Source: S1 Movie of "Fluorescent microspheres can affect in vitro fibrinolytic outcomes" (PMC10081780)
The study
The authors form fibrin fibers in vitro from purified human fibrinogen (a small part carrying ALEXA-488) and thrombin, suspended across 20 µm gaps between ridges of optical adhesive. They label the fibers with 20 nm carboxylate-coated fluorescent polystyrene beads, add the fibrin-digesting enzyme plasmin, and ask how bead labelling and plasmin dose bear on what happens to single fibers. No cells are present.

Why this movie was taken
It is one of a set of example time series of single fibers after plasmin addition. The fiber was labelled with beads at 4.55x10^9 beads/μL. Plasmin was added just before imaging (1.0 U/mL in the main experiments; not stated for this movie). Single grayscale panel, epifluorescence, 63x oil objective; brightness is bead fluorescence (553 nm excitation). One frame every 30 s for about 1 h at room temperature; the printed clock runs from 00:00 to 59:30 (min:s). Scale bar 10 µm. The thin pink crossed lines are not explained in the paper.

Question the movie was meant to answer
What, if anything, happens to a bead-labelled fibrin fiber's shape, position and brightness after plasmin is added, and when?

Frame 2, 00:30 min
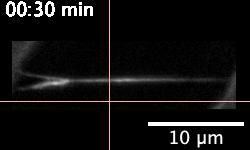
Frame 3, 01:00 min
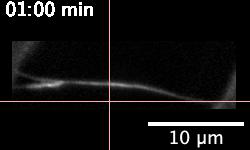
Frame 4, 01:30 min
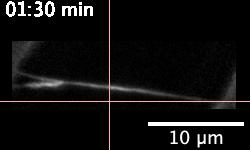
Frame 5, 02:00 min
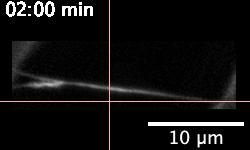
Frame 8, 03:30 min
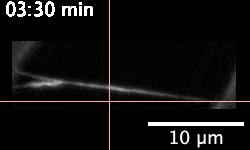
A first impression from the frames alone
The far end shifts about 2 µm along the ridge, then carries tension again for about 3 min before release. Seen: between 00:30 and 01:00 the far end moves sideways along the slanted ridge and the fork moves about 0.5 µm toward its own ridge. The span is nearly straight again by 01:30 and holds through 04:00 (04:00 from the notes). The new fork-to-ridge path is roughly 4% shorter, yet no lasting slack appears. Inference: the fiber had at least that much prestrain and lost it in one step, by partial detachment, peeling or a slipped anchor. A two-stage failure (shift, re-hold, release) differs from a single break or from lengthening without a break. The notes mention a companion beaded fiber that also shifted early, stayed straight and swung free later, so this could be a recurrent route in which attachment to the adhesive yields before the fiber does. The far end is partly hidden by the overlaid line.

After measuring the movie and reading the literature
Fibrin fiber shifts anchorage, holds, then lets go
In one movie of a stretched fibrin fiber in a clot-dissolving enzyme, one end jumped about 2.7 micrometres along its support at about one minute, the fiber stayed straight for some three minutes more, and only then came loose; 3 of 5 fibers in four movies shifted and held in this way, but whether the enzyme caused it is untested.

What cannot be tested comes first: there is no movie without plasmin, force is not measured, and the region behind the ridge edge is not visible. So neither the enzyme as cause nor the exact thing that yielded is shown.

The event itself is real in the 1 fiber of this movie. Between 00:30 and 01:00 its far end leaves its contact on the right ridge and reappears about 2.7 µm along the ridge edge. The right ridge does not move and the fiber stays equally sharp, which excludes drift and defocus. At 01:00 the span is S-shaped (rms 1.58 px); from 01:30 to 04:00 it is straight (0.24-0.32 px) at constant slope. By 04:30 it is blurred and loose, with a faint tail still near the right ridge.

Did it keep tension? It was straight and free of thermal blur, so not slack. The bead pattern contracts by about 2.5-3%, above same-epoch scatter of 1.5%, but the pattern is smooth, frame pairs are not independent, and the distal half alone gives no usable answer. The fork moves 0.5-0.7 µm toward its own ridge. A modest loss of prestrain fits, given the 23% stretch the authors estimate. The proximal span had already moved about 3 px by 00:30, so not everything happened in one step.

What yielded? In S4 a visible strand of the right fork disappears by 01:00 and the fiber holds straight to at least 29:30 before swinging free. In the upper S3 fiber the left anchorage changes at 01:00 and an upper-right strand fails around 04:00, with the fiber straight afterwards. In total 3 of 5 fibers in four movies shift and hold; the S2 fiber and the lower S3 fiber do not. These are chosen examples, not a rate.

Loss of one of two attachments is therefore my leading reading for S1, at about 50%. Against it, no second strand is seen there, and the material at the old contact maps close to the new contact, which favors an edge contact slipping or letting go (27%). The reader's mechanics (shift, hold, release) are supported. Its claim that adhesion yields before the fiber is not: in S3 and S4 fibrin strands are what go.

The paper reports ridge cleavage in 80.3% of cleaved fibers at this dose, a mean time of 75 s and re-sticking of ends, but no stepwise loss, and calls S1 cleavage along the length. The closest opened paper, Bucay 2015, describes single-point transection or elongation. What is left as new is a small descriptive point: cleavage time and place can be ambiguous when a fiber has more than one attachment.

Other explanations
1. Slip, peel or edge contact letting go without cutting, the fiber pivoting to an anchor behind the edge: 27%. For: free material length nearly conserved in S1; direction is the one tension would drive. Against: one jump within 30 s then three steady minutes; strand loss in S3 and S4; fibrin on a different glue showed no slip or detachment beyond two-fold extension. 2. Complete release, then re-sticking on the ridge or a fragment: 15%. For: the paper says cleaved ends can stick together; in S3 a freed left tail has a strand to the ridge again by 01:30. Against: in S1 frame 3 the end is already at its new place with only a mild S-curve. 3. Disturbance from pipetting or flow as the trigger: cannot be ranked without buffer-only controls and could underlie any of the above; the small proximal motion between frames 1 and 2 and the early slope change in S4 are compatible with it. 4. Drift, tilt, defocus, or contraction of a slack fiber: together under 8%; ridge edges fixed, width unchanged.

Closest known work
Nearest opened: PMC10081780 (source; most of text): same fibers, ridge cleavage, prestrain, re-sticking and bundling; S3 and S4 are its own movies. PMC4340865 (Bucay 2015, opened by keyword): single bead-labeled fibers on the same adhesive, 64% transected at one point, at least 29% elongating, prestrain; no shift and re-hold in the passages read. PMC5467299 (review, opened by keyword): inherent tension, transverse cleavage and bundling in general. PMC5455748 (opened by keyword): fibrin on another glue, no slip or detachment at over two-fold extension, no plasmin. PMC11703044: abstract only. Left as new: only the description of attachments failing in steps on one fiber, in 3 fibers. The 2-D network lysis study cited as ref 14, the likeliest place for it, was not found and not read.

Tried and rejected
Whole-ridge registration failed (shifts at the search limit for the left ridge, unstable on the right); replaced by row-by-row edges, which for the left ridge move by up to about 3-4 px in rows where the fiber joins it. First column tracker followed the overlay line and the first S4 tracker the scale bar; both redone. S2 tracking was noisy, so S2 is by eye. Distal strain alone was uninformative (0.954 ± 0.060). Search for a faint second far strand in frames 1-2 found none in the gap; one on or behind the bright ridge would be missed.

